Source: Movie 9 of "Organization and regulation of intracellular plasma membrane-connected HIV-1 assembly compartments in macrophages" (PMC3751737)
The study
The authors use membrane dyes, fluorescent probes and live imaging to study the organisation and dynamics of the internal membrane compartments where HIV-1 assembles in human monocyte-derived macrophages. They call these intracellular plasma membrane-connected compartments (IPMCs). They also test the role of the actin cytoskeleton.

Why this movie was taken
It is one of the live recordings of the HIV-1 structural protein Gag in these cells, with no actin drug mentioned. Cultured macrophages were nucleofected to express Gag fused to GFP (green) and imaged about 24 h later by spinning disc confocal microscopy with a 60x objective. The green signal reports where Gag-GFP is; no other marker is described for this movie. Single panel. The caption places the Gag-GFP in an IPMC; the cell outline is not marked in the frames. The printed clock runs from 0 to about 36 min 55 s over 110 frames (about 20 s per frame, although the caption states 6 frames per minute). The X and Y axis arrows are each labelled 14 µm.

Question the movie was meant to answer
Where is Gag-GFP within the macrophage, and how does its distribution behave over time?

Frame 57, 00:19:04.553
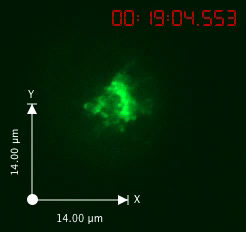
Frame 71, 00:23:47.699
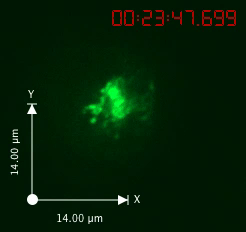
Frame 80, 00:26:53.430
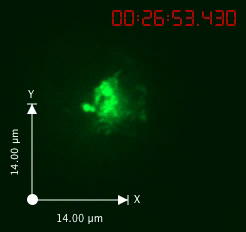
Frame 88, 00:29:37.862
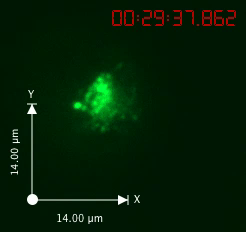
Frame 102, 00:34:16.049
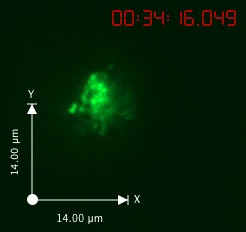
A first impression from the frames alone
A Gag-bearing strand links the core to the probable cell margin, fades, then seems to return as beads on the same path. Seen: a thin strand runs from the lower core to the arc around frames 60-66, then fades. A punctum stays at the arc's foot, near where the strand met it, from about frame 69 to 100. Around frames 91-97, faint beads or a faint line again lie between the lower core and this punctum. Known: narrow channels connect some IPMCs to the macrophage surface. Inference: one channel may persist while its Gag content or focus changes, and the punctum could mark its surface mouth, or Gag particles held there. The notes treat the strand as having faded and do not link it to the later beads. If the reading is right, this would be a live view of Gag along a core-to-surface channel. The signal is very faint, and no membrane marker shows the surface.

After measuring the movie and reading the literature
A viral-protein strand fades; later beads lie nearby
In one macrophage a thin strand of HIV Gag protein briefly runs from the internal store towards the cell edge, as the authors already show, and the faint beads seen later lie close to its path but could not be shown to be the same channel.

What cannot be tested comes first: this is one cell, one focal plane and one fluorescent protein. Whether any of the faint lines is a membrane channel, opens at the surface, or carries Gag along it is untested. A registered kymograph was not made; registered averages, peak lists and anchored profiles were used instead.

HIV-1 Gag collects in an internal macrophage compartment that can connect to the surface by narrow channels. The first reader proposed that one channel was seen, faded, and returned as beads.

The pieces are real in this cell. The strand gives a peak in 9 of 9 frames 58-66. A punctum persists in 33 of 33 frames 68-100, above the 99th percentile of far-side haze, though only 19 exceed the haze maximum. A bead between core and punctum is present in 18 of 18 frames 84-101, including 7 of 7 in the stated window of 91-97.

The link between strand and beads is not established. Against it, strand end and punctum are separate objects, 7-10 px apart in height, in 7 of 7 frames 69-75, and strand remnant and lower bead appear together in frame 84. From the core centre the early strand is at 4-21 degrees and the later bead at 33-44 degrees. In favour of it, the remnant moves towards the core-punctum line in frames 76-84, with the gap falling to 4-6 px and the angles overlapping. Its identity there is uncertain. Signal never clearly leaves the corner, so 'fades and returns' is also too simple. I favour neighbouring extensions or an extension plus puncta (about 60%), with one swinging extension as the main rival (about 22%).

Focus could produce the fading under any reading. In movie 10 a Gag thread is lost along with puncta across the field and partly comes back. No established return on one path was seen in 0 of 4 other movies, viewed as sampled frames; only two of these carry Gag.

The strand and arc are already published: Fig. 6E marks them with arrowheads at 21-24 min as thin channels, and the text mentions changing Gag in channels. Transient connection was shown more directly by sequential dextrans in PMC3726685, and tubes or multiple connections by EM in PMC2743285 and PMC4919869. What is left is an unreported punctum and beads in one cell, without a supported mechanism.

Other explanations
1. One flexible extension that swings down and is seen again: about 22%. For: convergence in frames 76-84; strand angle is not fixed (21 to 5 degrees in frames 60-66); beads then align with P. Against: two objects in 7 of 7 frames 69-75; A and B both present in frame 84.

2. Separate mobile puncta that line up by chance: about 15%. For: detached puncta in movies 8 and 10. Against: P keeps its place beside the core for 33 of 33 frames (about 11 min).

3. Focus change drives appearing and fading: compatible with any reading above and not excluded. For: movie 10 thread lost with field-wide puncta; summed signal in movie 9 falls from 612085 to 486408 over the movie, which could be bleaching or focus.

4. Noise, splice or codec artefact as the whole cause: about 3%. Against: persistence and null comparison, no splice-like jump at these frames, few saturated pixels. For: heavy blocky compression of faint haze, and 14 of 33 punctum frames do not exceed the null maximum.

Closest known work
Nearest: the source paper PMC3751737 (passages and figures opened), same strand in the same cell, read as a channel. Left as new: only the punctum and beads after 24 min in this one cell, with no established meaning.

PMC3726685 (passages opened): compartments can lose surface access, shown by sequential dextrans 40 min or 11 h apart and correlative EM. Same idea of transient connection; differs in not following Gag along a strand in the passages read.

PMC2743285 (passages opened): virion-filled tubes 150-200 nm wide, up to about 5 um, reaching the surface; fixed EM, no dynamics.

PMC4919869 (passages opened): block-face EM, multiple surface connections, buds in channels; fixed.

PMC2267008 (passages opened): live Gag, no clear constitutive movement between inside and surface.

PMC3342280 (passages opened): says connections may be highly dynamic; most compartments closed to antibodies.

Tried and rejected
Core registration with window averages: overview only, since the core changes shape. Core orientation as a rotation measure: jumps between frames. Haze threshold as the cell edge: blocky and out of focus. Automatic tracking of bead B jumped onto P at frame 95; peak lists were used for frames 95-101. Splice and saturation checked. Further searches returned no closer paper. My first draft called the same-path idea refuted; the convergence in frames 76-84 goes against that, so it is narrowed to 'cannot tell'.

